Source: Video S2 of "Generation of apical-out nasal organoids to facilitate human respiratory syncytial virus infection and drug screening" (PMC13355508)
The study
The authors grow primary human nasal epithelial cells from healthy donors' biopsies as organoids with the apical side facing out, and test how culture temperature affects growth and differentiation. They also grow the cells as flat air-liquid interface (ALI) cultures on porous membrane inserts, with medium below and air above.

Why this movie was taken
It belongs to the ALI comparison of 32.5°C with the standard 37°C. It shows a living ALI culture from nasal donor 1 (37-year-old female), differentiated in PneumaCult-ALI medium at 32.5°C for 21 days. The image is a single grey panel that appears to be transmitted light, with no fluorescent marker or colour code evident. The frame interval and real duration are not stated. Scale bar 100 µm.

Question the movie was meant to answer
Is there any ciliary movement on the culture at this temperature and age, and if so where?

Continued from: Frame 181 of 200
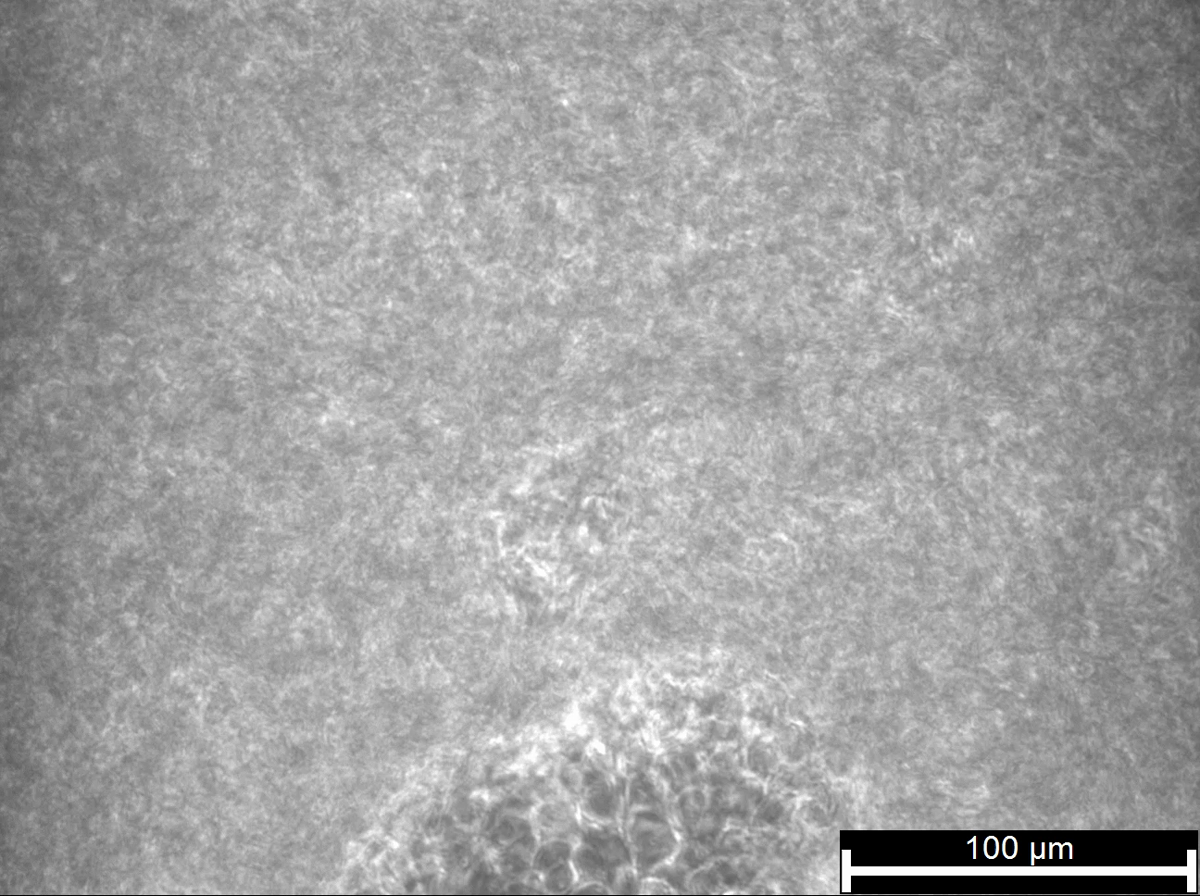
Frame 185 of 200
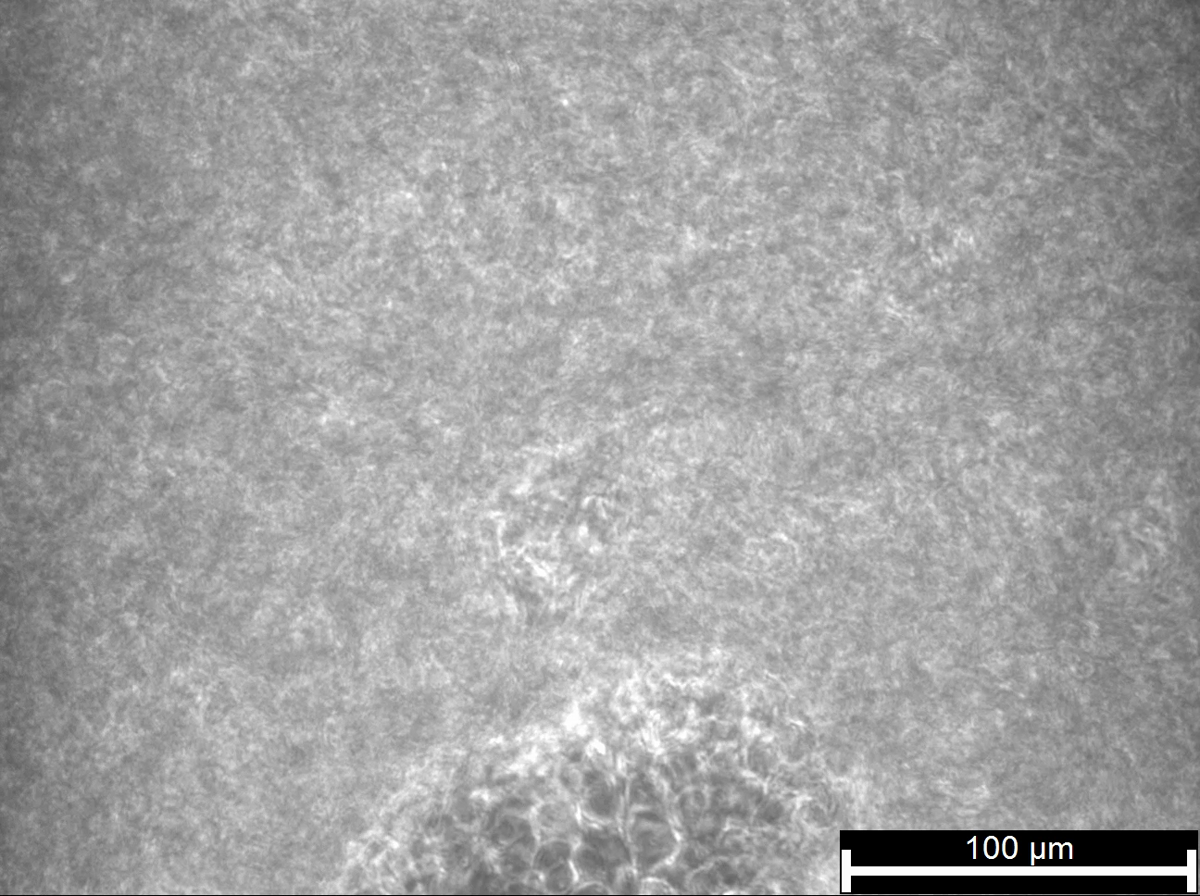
The ring cells are near a turning point of their swing, reached at about frame 183, so their texture changes little over these four steps. A stroke slows and reverses at each end, so a quiet moment here does not mean the cilia have stopped. The last frames also repeat an exposure, so fewer independent views are available than the frame numbers suggest.

The dome cells and the rough patch keep their outlines, and no mucus or debris is carried across the surface. Elsewhere, few mature multiciliated cells in this plane is the likelier guess, with idle or out-of-focus cilia not excluded.

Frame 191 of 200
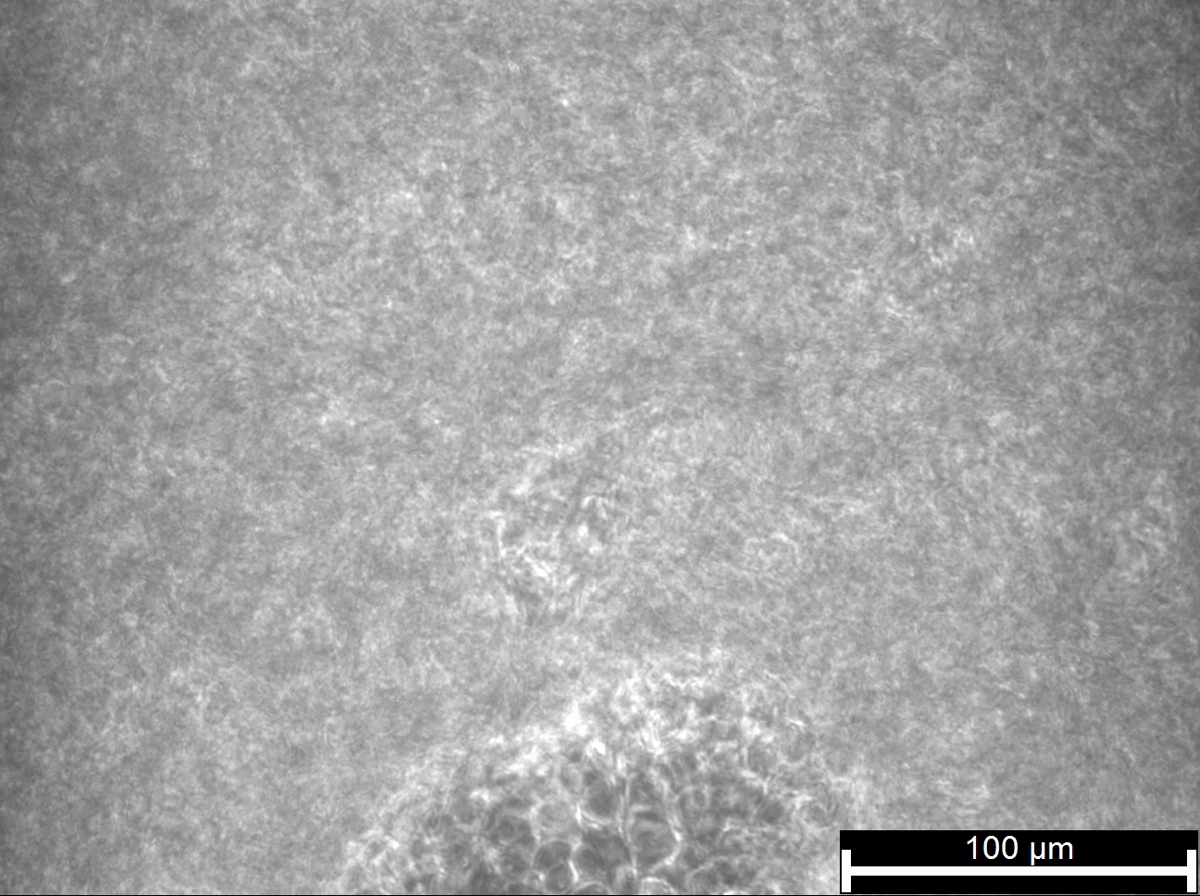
The ring cells swing to their next crest, near frame 189, and the ring's texture again changes more over these six steps than any quiet stretch of the sheet. The spot on the dome side crests within a frame or two of it. The two have kept time since early in the movie, which suggests that their cilia are coupled through mucus, fluid or the shared tissue, or that one tuft moves both.

This field therefore does contain local rhythmic movement, most likely ciliary, at the ring and a few other small spots, while the dome and most of the sheet stay quiet. No mucus is carried along. One field cannot say whether the lower temperature delayed ciliation; that needs several fields and the matched 37°C culture.

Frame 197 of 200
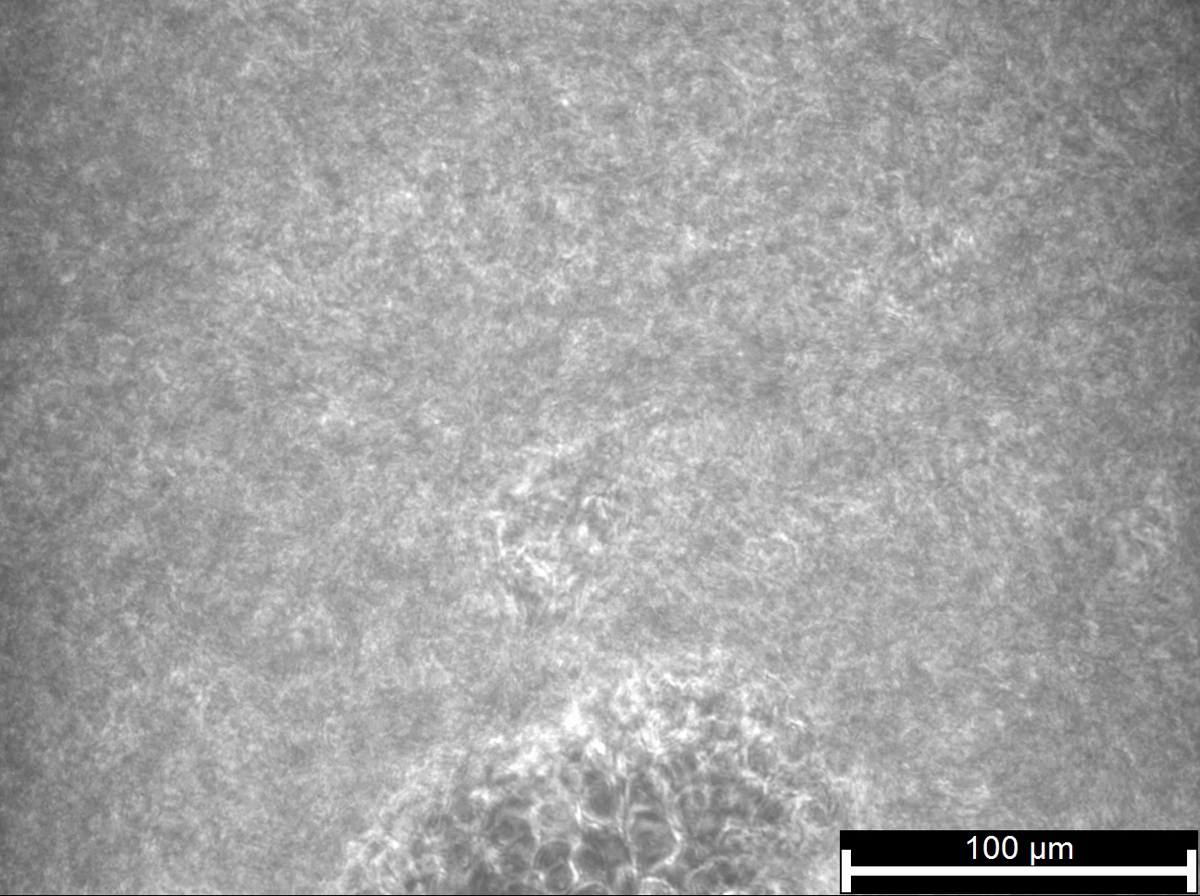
The ring cells leave their crest and swing toward the opposite extreme by frame 197, about half a cycle, in the same way as before. The bright arc stays fixed and the fainter texture moves, so the likely multiciliated cells hold their position while their cilia beat.

The quiet of the rest of the field is harder to read. I cannot be sure that the fine texture outside the dome marks the apical surface: part of it could come from the porous membrane beneath the cells, which also scatters transmitted light and could hide small strokes above it. Sparse cilia and poorly visible cilia are thus both plausible there. The dome cells and the rough patch keep their outlines, and no mucus or debris is carried across the surface.

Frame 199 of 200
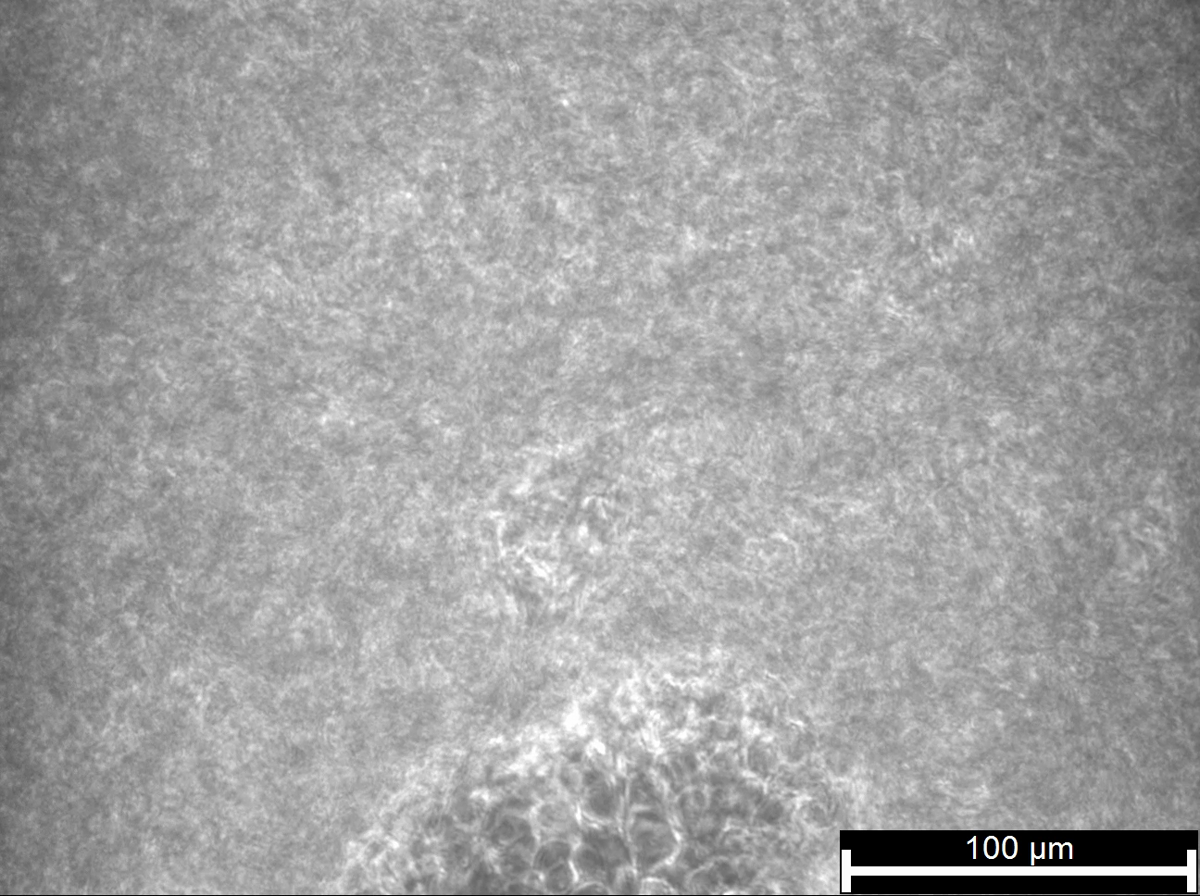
The ring cells start to swing back in these last two steps, a single new exposure and about a sixth of their cycle. The dome cells and the rough patch keep their outlines, and no mucus or debris is carried across the surface.

The movie ends with a place to point to: the ring-like feature and the tissue beside it, which has swung with a period near 13 steps since early in the movie, and a few smaller spots with rhythms of their own. Cilia on a handful of multiciliated cells are the likely cause. Elsewhere, cells that have not built mature motile cilia would explain the quiet, as would cilia that are idle, weak or hidden outside the focal plane. The movie cannot blame the temperature, since donor, medium and culture age also set when beating begins. A ciliary tubulin stain and several matched 37°C fields would help.

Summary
The nasal epithelium stayed still as a sheet from frame 1 to frame 199, but a few cell-sized spots in it moved rhythmically, most likely by ciliary beating. In such cultures, basal cells on the membrane renew mucus-making secretory cells and multiciliated cells. Multiciliated cells beat when dynein motors, powered by ATP, slide ciliary microtubules.

The main active area covered the ring beside the rough patch and the tissue next to it, roughly 24 by 11 µm. Its fine texture swung with a period of about 13 frame steps, some 15 cycles in all, while the ring's bright arc stayed fixed. A spot about 23 µm away, toward the dome, kept the same time. Two weaker spots farther from the dome had their own periods, near 11 and 9 steps. The movement is too faint to see reliably in single frames, and near frame 183 the ring was at a turning point, so it looked still.

The dome cells kept their outlines and no mucus or debris travelled. The rough patch kept its outline, but contrast inside it drifted slowly without rhythm. Fixed cell positions are expected in a crowded, tightly joined epithelium and say little about ciliation or health.

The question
Yes, there is probably ciliary movement, but it is sparse and weak: at the ring and its neighbour, and at two smaller spots. Clear rhythm was confined to well under one per cent of the field. Each spot repeats through both halves of the movie, quiet tissue does not share the rhythm, and the spots differ in period, so lamp flicker or vibration is an unlikely cause. Mucus or membrane rocked by hidden cilia could contribute.

The beat frequency in hertz cannot be given. The frame interval is unknown, each exposure appears twice in the file, and a faster beat could be undersampled; other work recommends sampling at least three to four times faster than the beat (PMC9178357). Beats smaller or less well focused than these would have been missed, so the quiet sheet may still hold cilia. In the companion movie that file order assigns to the same donor and day at 37°C, about half of the field moves rhythmically. That fits less extensive active ciliation at 32.5°C, but it compares single fields whose temperature labels rest on file order, so it cannot show that temperature is the cause.

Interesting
1. The dome cells show rounded and polygonal outlines while the surrounding sheet does not. The epithelium may bulge or be multilayered there, perhaps from uneven growth or fluid trapped beneath it. I am moderately sure of a height or thickness difference, but unsure of its cause. A focus stack with nuclear, tight-junction (ZO-1) and basal-cell (KRT5) stains would test this.

2. The rough patch changes slowly and irregularly over an inner area about 25 by 21 µm, with no net displacement. It could be settling mucus, a shed cell or a shifting surface. My confidence in any one is low. Washing the surface and filming again, then staining for MUC5AC and a cell-death marker, would separate these.

3. The ring and the spot on its dome side keep the same period and stay in time, while spots 50 µm or more from the ring do not. Coupling through mucus, fluid or tissue, or a single tuft moving both, would explain this. I am fairly confident of the rhythm and less so of the coupling. A high-speed recording with tracer beads, followed by acetylated-tubulin staining of the same spots, would decide.

